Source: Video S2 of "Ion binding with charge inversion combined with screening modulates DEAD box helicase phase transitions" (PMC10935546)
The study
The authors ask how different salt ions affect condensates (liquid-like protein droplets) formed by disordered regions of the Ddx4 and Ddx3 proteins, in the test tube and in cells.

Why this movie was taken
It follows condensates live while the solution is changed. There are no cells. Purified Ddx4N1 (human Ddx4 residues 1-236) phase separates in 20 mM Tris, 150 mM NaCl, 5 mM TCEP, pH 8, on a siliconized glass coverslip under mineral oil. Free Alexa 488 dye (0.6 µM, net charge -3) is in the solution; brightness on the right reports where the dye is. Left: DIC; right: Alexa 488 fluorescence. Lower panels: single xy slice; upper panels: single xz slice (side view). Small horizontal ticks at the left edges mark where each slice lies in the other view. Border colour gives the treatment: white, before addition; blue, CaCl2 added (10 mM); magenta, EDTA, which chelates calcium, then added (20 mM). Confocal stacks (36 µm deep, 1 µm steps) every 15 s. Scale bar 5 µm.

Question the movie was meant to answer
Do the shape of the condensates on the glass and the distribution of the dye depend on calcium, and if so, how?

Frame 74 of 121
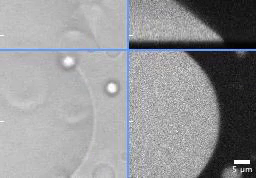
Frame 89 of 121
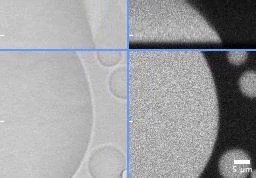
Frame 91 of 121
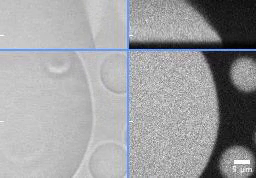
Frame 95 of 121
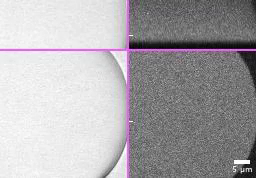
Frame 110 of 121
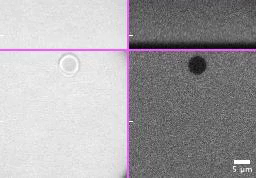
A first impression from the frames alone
Wetting responds to calcium removal before the dye in the interior does, and dye loss depends on size. Seen: at frame 93 the wall already leans outward, while the deep interior near the glass is still brighter than the rim and top. The neighbouring droplets, roughly 10-13 µm wide, are already evenly dim, about like the body's rim. By frame 95 the gradient has nearly gone. Established: diffusive equilibration takes longer in larger bodies. Inference: interfacial tensions are set by the outer layer and change first, while bulk partitioning lags. One frame therefore holds small and large bodies at different stages of the same chemical change, so shape and dye partitioning can be temporarily uncoupled.

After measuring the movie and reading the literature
Dye leaves one big protein droplet outside in
In one movie, just after calcium was removed, the one large droplet was still bright deep inside while its edge and two small droplets had already dimmed, as ordinary diffusion would give; whether its shape responds before the dye, or size itself sets the speed, was not shown.

The claims that shape responds before dye, and that size sets the rate, are not established. There was 1 EDTA addition in 1 movie, 1 large body and 2 small droplets; scaling with size, a repeat and a calcium readout cannot be tested here.

When EDTA strips calcium, these Ddx4 droplets lose their extra negative dye and stop spreading on the glass. In the 1 large body the dye loss starts at the edge. Before EDTA it is uniform beyond 2-3 um from its wall. In frame 93 brightness rises from 136 near the wall to 167 at 21 um, against 168 and 176 in frame 91; the gradient is weaker in 94 and gone by 97. All 3 sectors show it. Blur cannot make it, since frame 91 has a more sloping wall and no such gradient. Depth describes it better than field position, though a small positional part remains.

Both small droplets had dimmed 17-18%, near the body's rim (20%) and unlike its interior (5%). This is a contrast of depth more than of size. At equal depth from the edge, droplets and body kept similar fractions, for example 0.775 and 0.773 against 0.764 at 2.8 um. Only the droplet centres were slightly lower, by 1-2 standard errors, and the droplets were dimmer before EDTA.

Diffusion in a finite sphere fits both frames and gives about 7.5 um2/s if frames are 15 s apart, 4-18 for other radii. This is a consistency check; which molecule limits is untested.

The order of shape and dye cannot be read. Frame 92 is blank, and by frame 93 both wall and rim dye have changed. The side view is unsafe: stacks scan upward, and the wall moved 18-20 px between stacks 93 and 94. That could make the lean and scan delay the dim top, although some steepening from about 50 deg remains.

The paper calls the reversal immediate and plots one trace, with no profile. The nearest paper I opened, PMC8580480, already fits such radial relaxation after bleaching; size scaling is in PMC13645380. What remains is one unremarked example after calcium removal.

Verdict: an expected diffusion transient, qualifying 'immediately' for the interior of one large body. Fast single-plane imaging in a flow cell, with many droplet sizes and a calcium indicator, would settle size and order. The calcium step, with a low angle while uniform dye is half risen, is a better but confounded lead.

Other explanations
1. Partial-volume blur: <5% as main cause. The gradient reaches >20 um, while frame 91, with a more sloping wall, is flat beyond 2-3 um.

2. Stack timing: <5% for the radial gradient, since one xy slice should take about 0.2 s (computed from the Methods settings). About 70% that it makes most of the vertical gradient; it may make the lean. Even if all 18-20 px of motion fell inside stack 93, the wall would still be about 65-73 deg against about 50 in frame 91, so some dewetting is likely real (inferred).

3. Field shading: <5%. Frames 91 and 97-99 vary by only a few grey levels.

4. EDTA or dilution arriving from one side: about 15% as a contributor. All 3 sectors are graded and depth wins over x and y alone, but adding x and y still improves the fit, and the rim is a little brighter in the upper third. Both droplets lie on the right.

5. Coalescence or flow bringing in brighter material: about 10%. The wall moved, but pre-EDTA frames were uniform.

6. Pre-existing droplet offset: this explains most of why the small droplets look dimmer than the body at equal depth.

7. Saturation and bleaching: the >250 fraction is constant at 0.003, probably the scale bar; bleaching would not give rim-first loss.

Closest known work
Nearest: PMC8580480 (opened, passages). It measures radial fluorescence profiles in condensates after full bleach and fits Fickian diffusion with a moving boundary value; D inside is 5.65 and 1.68 um2/s in two coacervates. Same physics and analysis. What is left as new is only the setting: one body, dye leaving after calcium chelation.

PMC10935546 (source; opened, passages): same event, reversal called immediate; no profile.

PMC13645380 (opened, passages): exchange time scales with R2, R or not at all depending on the limiting step. Covers the size claim; no calcium or wetting.

PMC12373509 (opened, passages): sharp linear invader front in DNA condensates, contrasted with blurry Fickian gradients; the present gradient is blurry.

PMC11919390 (opened, passages): Ddx4N contact angles need aberration correction; no ion switch in the passages read.

PMC12873376 (opened, passages): NPM1 exchange by flow cytometry, age dependence.

PMC10203268 (abstract opening only): salt-driven wetting transitions on membranes.

I found no paper timing wetting against interior dye after calcium removal; the searches cover titles and abstracts of open papers only.

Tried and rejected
Rejected for the radial gradient: rim blur, field shading, a purely left-right sweep. 
Came out against the reading: matched-depth comparison gives no clear size effect; droplets show no size trend between themselves; depth+x+y fits better than depth alone; half-space erf fit fails on frame 94 (Dt 3065). 
Vertical gradient rejected as independent evidence. 
Looked for an inward uptake front after CaCl2: frame 20 is flat and later rims are dimmer, not brighter. 
Contact-angle fits with only part of the outline in view are unreliable (e.g. frames 50, 74). A check failed on an import.

